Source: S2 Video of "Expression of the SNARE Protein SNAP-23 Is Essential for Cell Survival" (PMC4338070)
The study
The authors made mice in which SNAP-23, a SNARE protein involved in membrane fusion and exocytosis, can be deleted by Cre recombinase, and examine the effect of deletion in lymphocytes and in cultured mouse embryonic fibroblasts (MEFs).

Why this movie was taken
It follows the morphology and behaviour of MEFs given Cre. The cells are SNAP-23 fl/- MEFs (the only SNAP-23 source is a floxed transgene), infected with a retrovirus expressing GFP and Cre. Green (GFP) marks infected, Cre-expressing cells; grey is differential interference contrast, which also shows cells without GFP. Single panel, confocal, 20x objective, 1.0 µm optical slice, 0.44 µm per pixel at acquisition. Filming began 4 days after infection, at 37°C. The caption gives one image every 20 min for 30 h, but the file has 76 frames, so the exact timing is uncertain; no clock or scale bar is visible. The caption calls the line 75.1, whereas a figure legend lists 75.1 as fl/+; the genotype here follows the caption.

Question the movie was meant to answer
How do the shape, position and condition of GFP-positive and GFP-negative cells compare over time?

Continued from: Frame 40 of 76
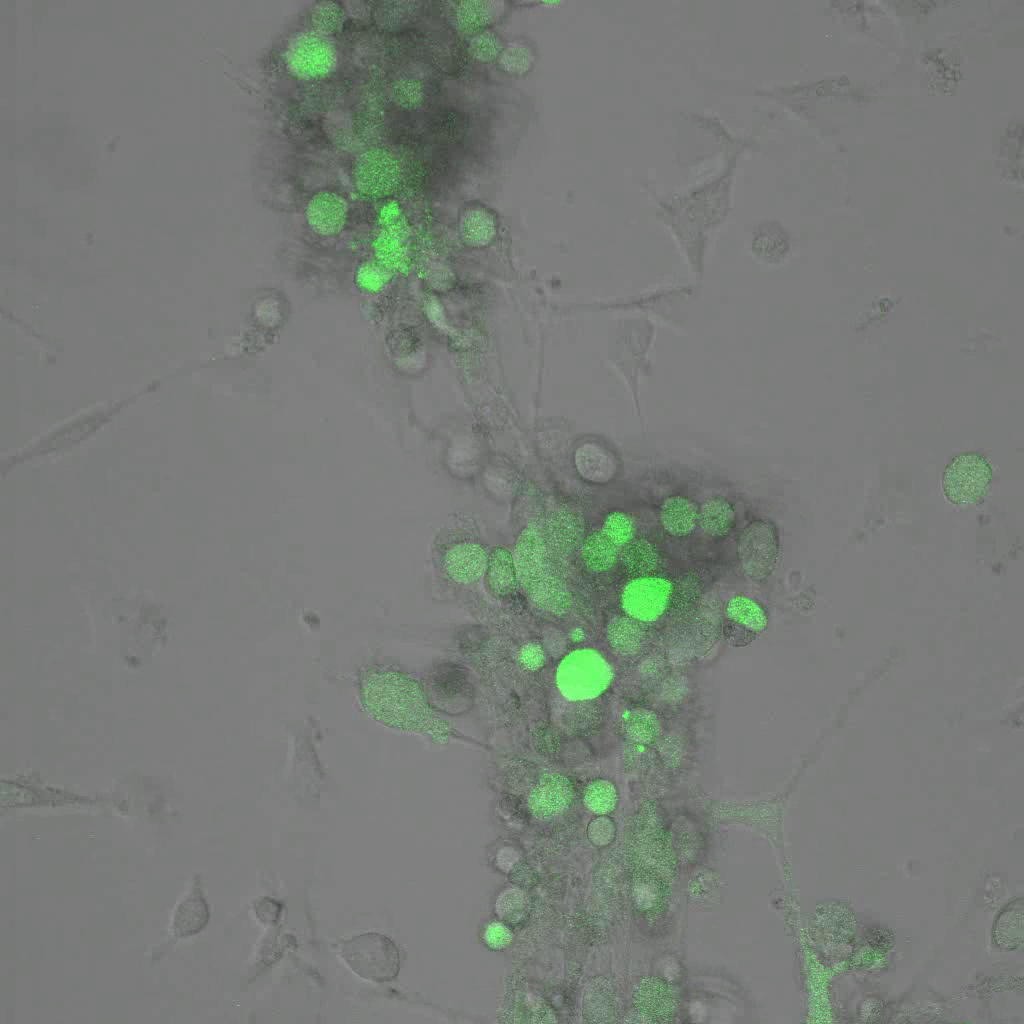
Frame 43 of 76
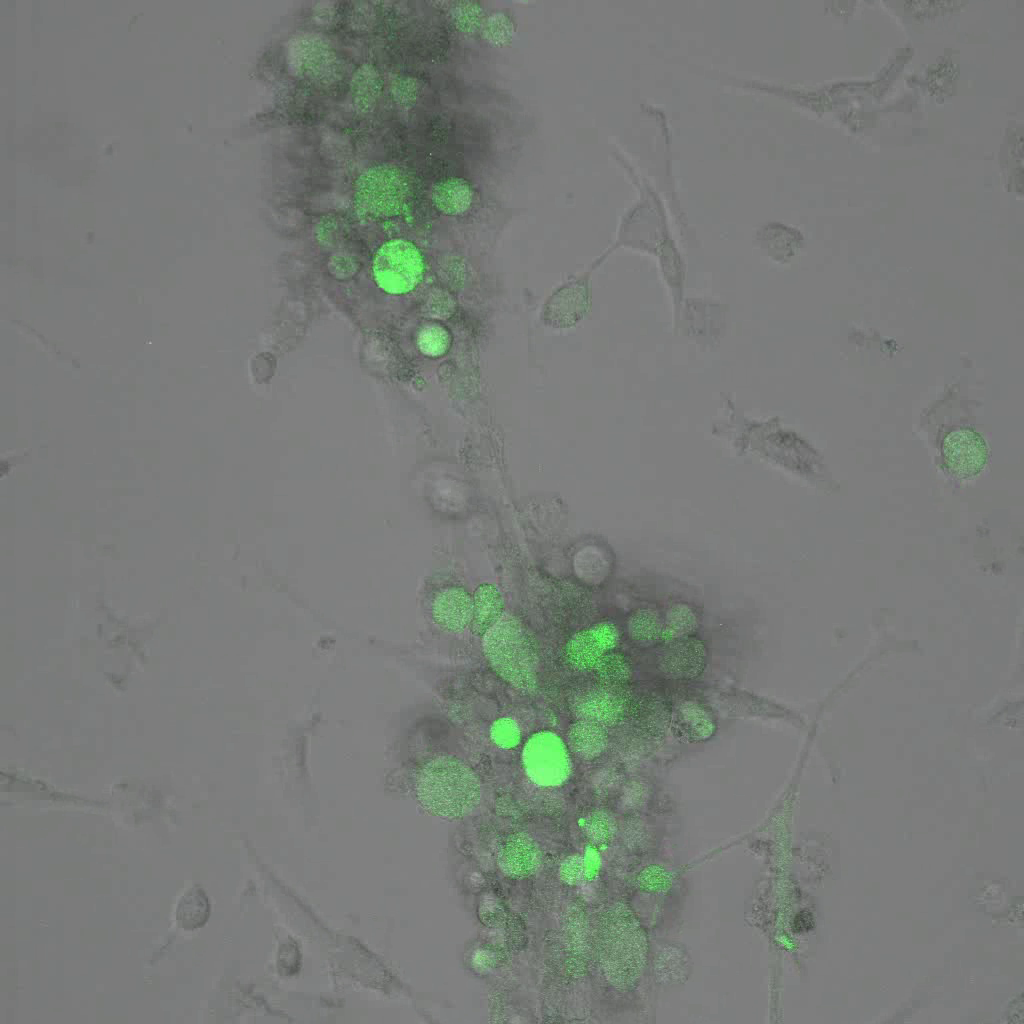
Weakly GFP-positive cells complete their rounding while GFP-negative neighbours can still spread, the clearest contrast yet. The teardrop cell beside the dark sphere keeps its tail through frame 41, then by frame 42 is a smooth sphere. It has not divided, which further supports failed anchorage over mitosis. At lower right, the branching GFP-positive strands thin to threads while a compact body appears at the mass edge, still tethered to them. Cytoplasm probably drains or recoils along surviving attachments, making new protrusion less likely.

In contrast, a compact GFP-negative cell at lower left gives way to a long, flat spindle by frame 43, and another right of the mass elongates with a ragged edge.

The central mass keeps moving away from the upper aggregate, thinning the bridge. In that aggregate, the knobbly clump is replaced by a bright sphere with dark hollows by frame 42. If it is the same material, it rounded up rather than only fragmenting; vacuoles or another cell entering focus are possible.

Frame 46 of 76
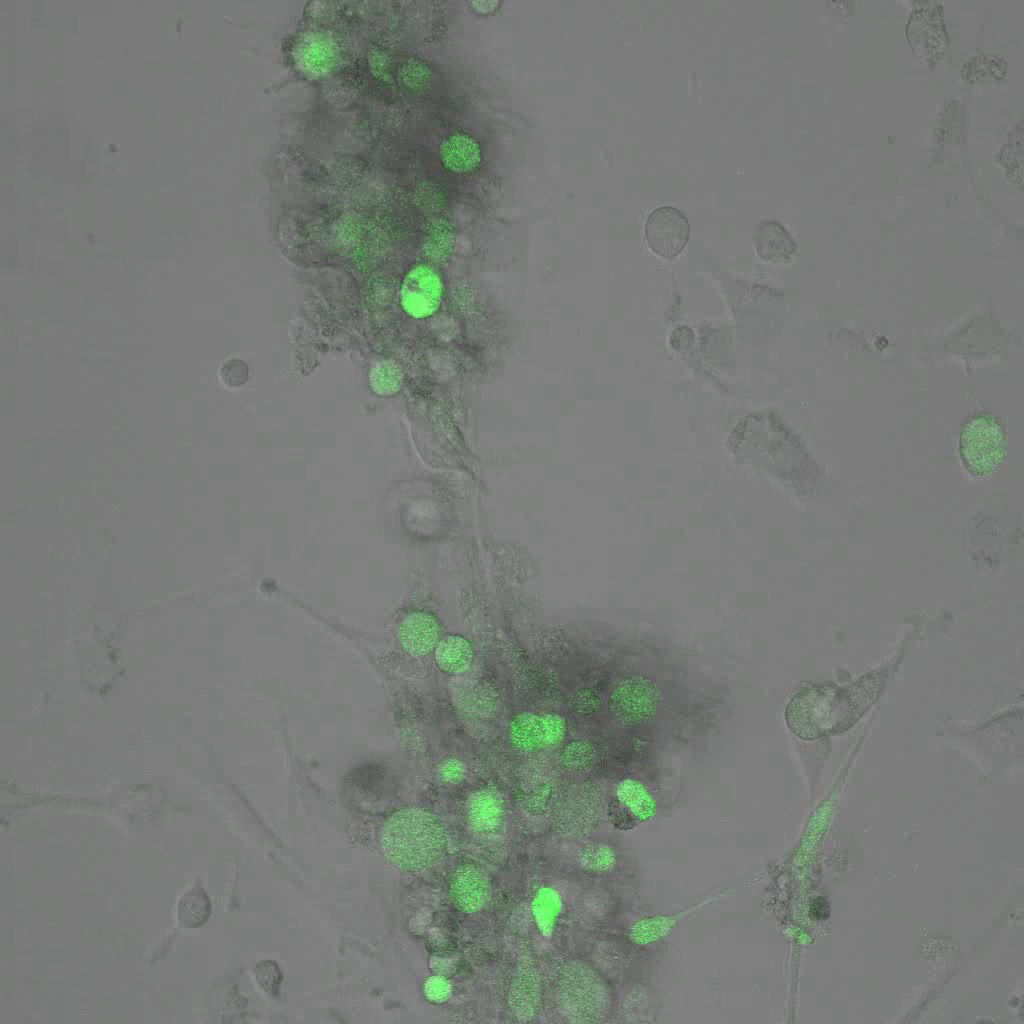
Pulling now breaks a connection rather than just stretching it. A spindle cell spans the central mass and the branching strands at lower right through frame 45. By frame 46 the mass has let go of it, and a compact body with an adjoining weakly GFP-positive sphere sits on the strands. The bridging cell probably recoiled toward its outer anchor, perhaps carrying along one of the mass's edge spheres. The smaller GFP-positive cell below becomes a tapered spindle as its tether thins, so tension still shapes it.

The brightest central cell loses its smooth outline by frame 44, buds, then becomes smaller and dimmer. Blebbing with leakage or shedding fits, though it may partly have left focus.

Among GFP-negative cells, a long spindle at upper right becomes a sphere on a thread by frame 46; mitosis or detachment is possible. Another appears to spread out from beneath the right-hand GFP-positive sphere, which stays rounded and undivided, keeping the contrast in spreading visible but imperfect.

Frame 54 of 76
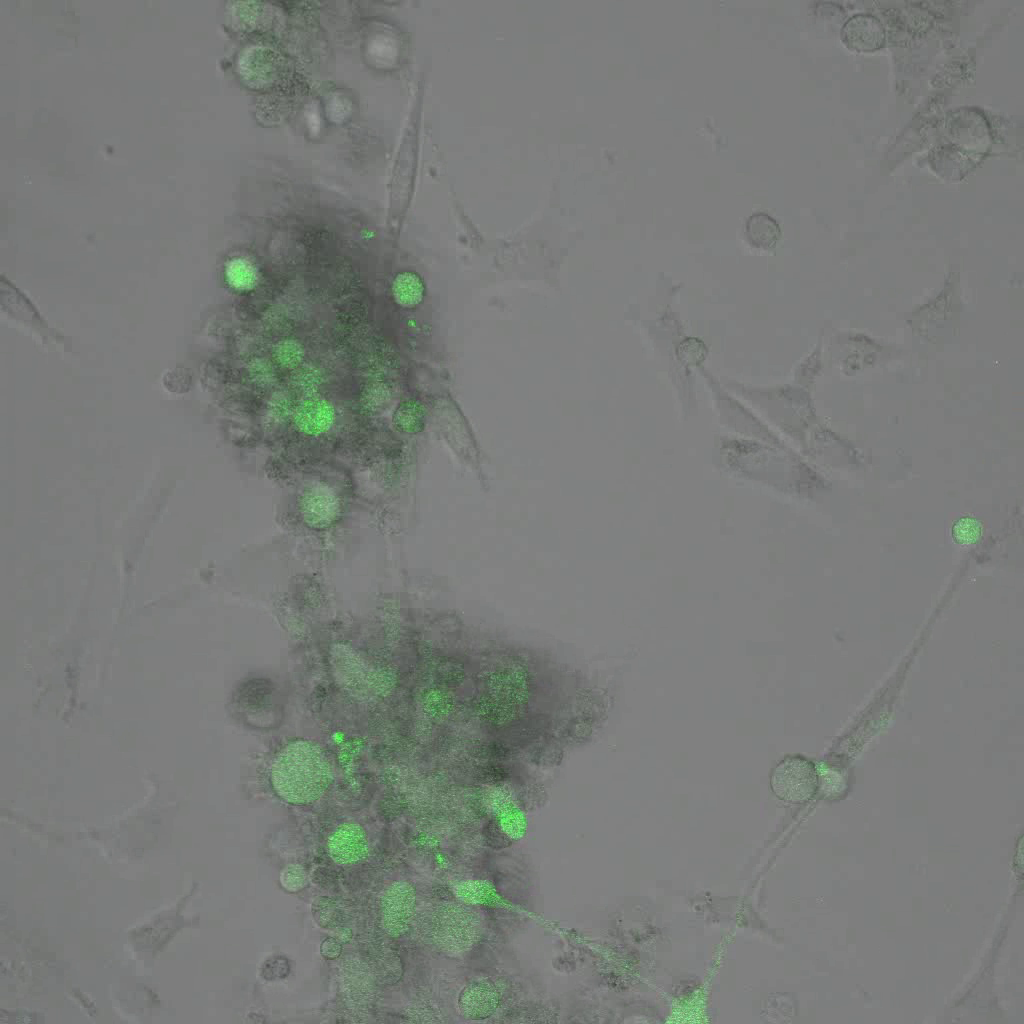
A GFP-negative cell completes a division, the clearest sign yet that the culture can still support healthy fibroblasts. The sphere on a thread at upper right stays round through frame 47, is two touching spheres in frame 48, and its daughters flatten from frame 49 to become two spread cells by frame 51. Its rounding was therefore mitotic and reversible. Other GFP-negative spindles also appear.

Intense GFP-positive cells in the central mass instead go to pieces. One brightens into a two-lobed body by frame 49, narrows to a strand and is specks by frame 53; another holds until frame 50, then dims abruptly and leaves specks. Apoptotic fragmentation fits both better than clean rupture. The rounded GFP-positive cell at the right margin, about 21 µm wide, becomes two touching but unequal bodies in frame 50, and a single sphere of about 12 µm is nearby from frame 52. Shedding or fragmentation fits the unequal sizes better than division, and nothing re-spreads.

The upper aggregate rounds up, separates from the cells above it and moves toward the mass, as a GFP-positive sphere passes from the mass to its underside, probably along a contractile link. The mass moves outward to the left, and its tapered cell keeps gripping the lower-right strands through a lengthening tether, so some adhesions still bear load.

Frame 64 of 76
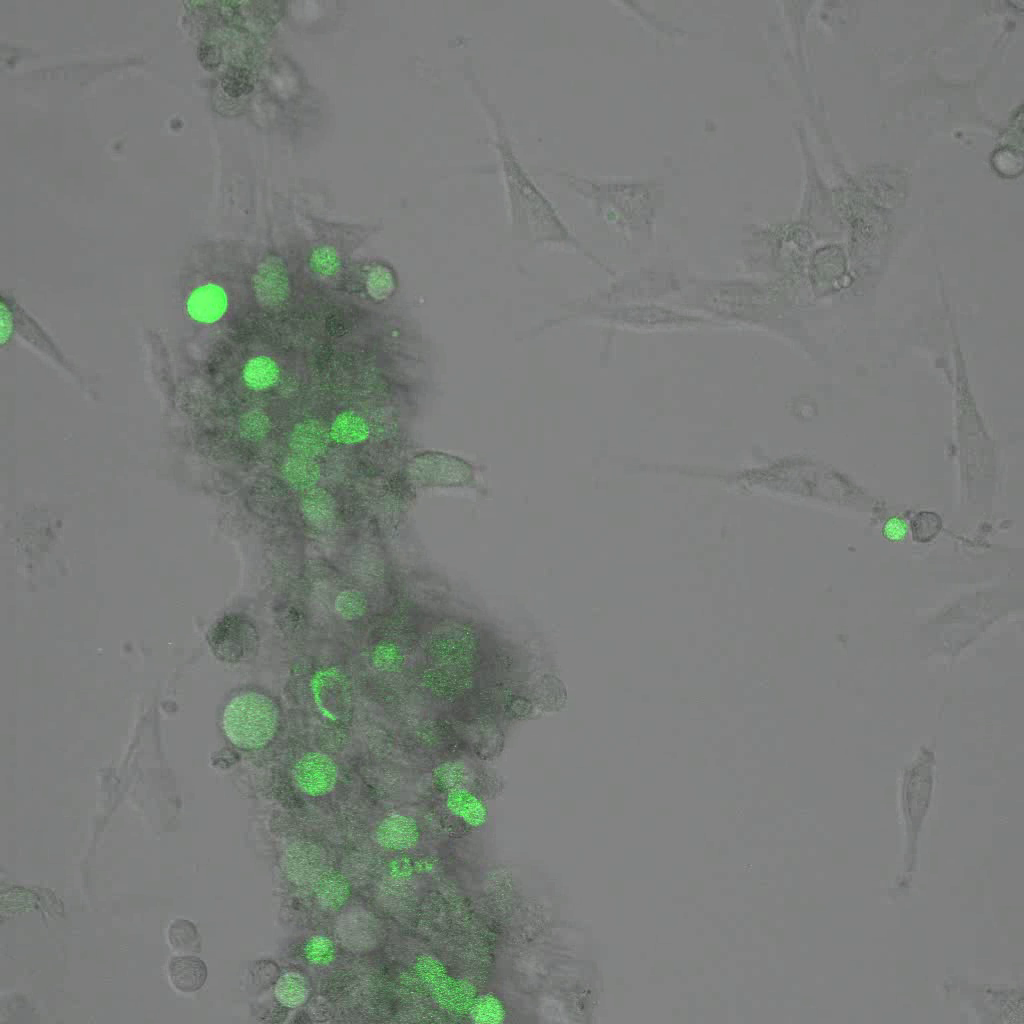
The cell mass wins its tug-of-war with the lower-right anchors. Of two spheres carried on the long bridging spindle, the larger collapses into a granular body in frame 55, and by frame 56 the strands, their bright anchoring cell and the spindle are all gone. Granular bodies then crowd the mass's lower edge, probably their recoiled remains. The tapered cell keeps a tether until about frame 59; by frame 62 its strands loop to a sphere, and by frame 64 irregular beads and a row of bright lobes remain, suggesting collapse with fragmentation. Contraction instead draws the mass and upper aggregate together, closing their gap.

In the mass, earlier specks give way to a GFP-positive ring by frame 59, which opens to a crescent. Thin cytoplasm around a vacuole or engulfed body would fit, so my apoptotic reading is less certain. The brightest sphere, on the upper aggregate, stays smooth and about 18 µm wide: rounding need not mean prompt lysis.

GFP-negative fibroblasts now migrate and spread across open ground at right, strengthening the contrast. At lower left, a GFP-negative spindle rounds into a sphere by frame 62 and a separate cell beside it rounds by frame 64. They end as two touching spheres, which are neighbours rather than daughters.

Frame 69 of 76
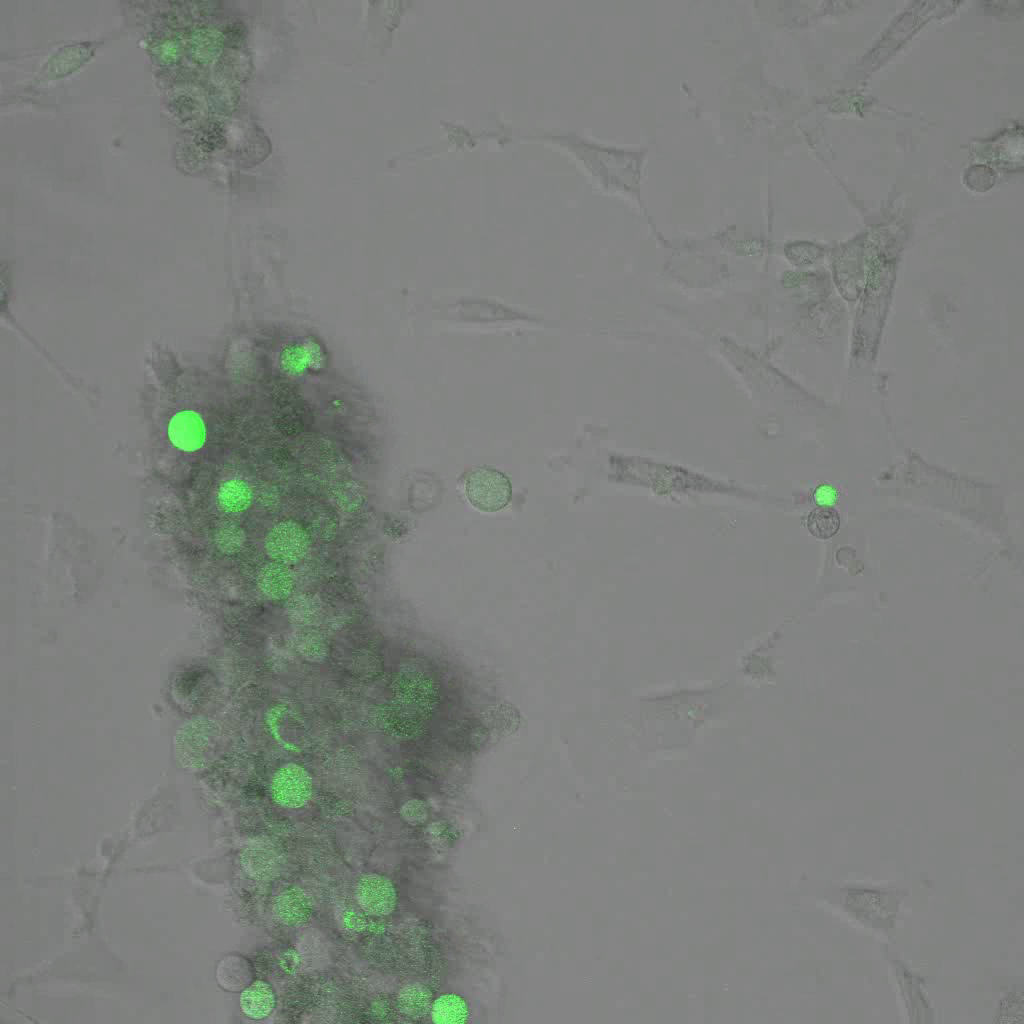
The mass still contracts, now shortening along its length: its upper end, with the brightest sphere, moves toward a more slowly shifting middle, probably pulled by living cells inside. On its right edge, a weakly GFP-positive cell withdraws its pointed end, becomes squarish by frame 67, then comes free and rounds into a sphere by frame 69. It keeps its GFP, so detachment precedes any lysis.

Others lose integrity. The large sphere on the left edge loses most of its GFP by frame 66 but its body remains, favouring leakage. An intense cell in the upper mass rounds, then by frame 68 only specks remain, suggesting fragmentation.

The crescent closes into a ring, then reopens, so its earlier opening was probably a shifting optical section through one thin shell.

GFP-negative fibroblasts keep changing shape and migrating; one spindle at lower right broadens. Of the two touching GFP-negative spheres at lower left, one separates by frame 66 and flattens again by frames 67 and 68, while the other stays round. Rounding is thus reversible in at least one GFP-negative cell, without a division. A weakly GFP-positive spindle near the upper aggregate also stays spread, so the contrast remains imperfect.

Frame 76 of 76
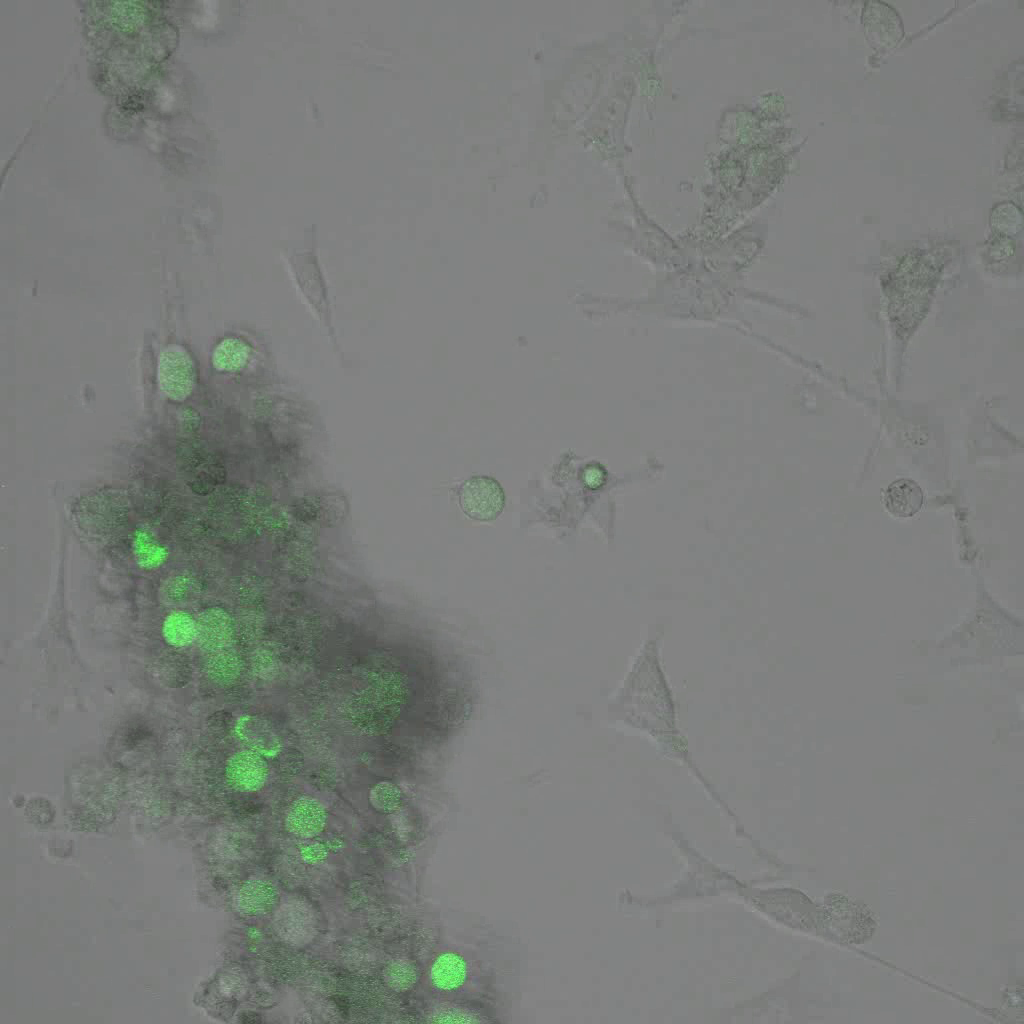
The surviving contractile cells still shorten the mass, but its brightest cell now fails. That sphere is carried toward the middle, narrows from about 18 to 15.5 µm by frame 71 and is a lobed, irregular body one frame later. It keeps intense GFP, so shrinkage and apoptotic-like fragmentation fit better than rupture: its long smooth phase delayed collapse rather than preventing it. Two GFP-positive cells at the upper tip stay behind as the interior contracts.

The sphere that came free by frame 69 keeps its GFP but neither re-spreads nor divides, consistent with lasting loss of anchorage.

GFP-negative fibroblasts still remodel: one goes from polygon to long spindle by frame 75, then to a triangle with a trailing process. The contrast remains imperfect, because a spindle with faint GFP shortens into a ragged body by frame 74, reeling in a small bright sphere, and faintly labelled cells at upper right clump.

Overall, Cre-expressing cells round, detach and often die, consistent with SNAP-23 loss. In the study's control movies, fl/+ cells given the same virus stay broad and spread, which argues against Cre or viral toxicity alone, although they are another line.

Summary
Fibroblasts stay flat by balancing matrix adhesion against actomyosin contraction while membrane traffic renews their surface. In other cells, a SNAP23-containing SNARE complex delivers integrins and supports spreading (PMC2925818). Here that balance tips toward contraction in most GFP-positive, Cre-expressing cells. Times are approximate, assuming 20-24 min per frame.

At frame 1, many GFP-positive cells are already round, though some remain spread. By frame 18 (6-7 h), cells have withdrawn processes, recoiled and become spheres, and some have ruptured. A cohesive aggregate then lifts and is drawn inward, so force generation outlasts anchorage. By frame 31 (10-12 h), a few weakly GFP-positive cells still spread, but two followed closely round up by frames 35 and 42 without dividing. By frame 43 (14-17 h), contracting masses draw apart and pull on their remaining anchors. A GFP-negative cell divides at frame 48 and its daughters re-spread. The lower-right anchors give way by frame 56 (18-22 h). The GFP-covered area falls from about 17% of the field at frame 1 to 7% at frame 43 and under 5% at frame 76 (25-30 h), through rounding, lifting, lysis and cells leaving view. A dense GFP-positive mass remains while GFP-negative fibroblasts spread across open ground.

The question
GFP-positive cells mostly round, detach, gather into contracting masses and often appear to die. Many GFP-negative cells instead stay flat, extend processes and migrate; one clearly divides, others probably do, and one rounds and then flattens again. Frames 1, 18, 31, 43, 48-51 and 76 show this, with frames 43 to 76 clearest.

The movie answers the descriptive question largely, but not cleanly. Some weakly GFP-positive cells spread for hours, some GFP-negative cells round, and cells that leaked GFP can pass as negative. The paper's other movies help: a second fl/- field given Cre also gathers into rounded masses, mock-infected cells remain a flat sheet with few round cells, and GFP-positive fl/+ cells given Cre stay broad and spread. Toxicity of Cre or virus alone is therefore unlikely. SNAP-23 loss remains inferred, because SNAP-23 is not measured here, the fl/+ cells are another line, and the genotype of line 75.1 is listed inconsistently.

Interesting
1. Rounded cells leave the dish but hold together, and their masses shorten and pull on distant anchors (frames 20-76). Matrix adhesion may fail before cell-cell adhesion or contractility. I am fairly sure of the behaviour, not the mechanism. Imaging integrins, paxillin and cadherins, with myosin inhibition and SNAP-23 re-expression, would test it.

2. Some spheres lose GFP within one frame yet leave a body (frames 11, 17, 30), while others bud or fragment and keep it (frames 31, 72). There may be two death routes, or early and late stages of one. Confidence is moderate, because focus varies, and one sphere that narrowed by frame 18 was smooth again by frame 19. Annexin V, a membrane-impermeant dye and a caspase reporter, with and without caspase inhibitors, would separate them.

3. One GFP-positive sphere has dark hollows (frame 43), and a ring or crescent persists late (frames 59-76). These could be vacuoles from altered traffic, engulfed cells or dying shells. Confidence is low from a single optical slice. Z-stacks with membrane and lysosome markers, and mixed cultures of differently labelled cells, would distinguish them.

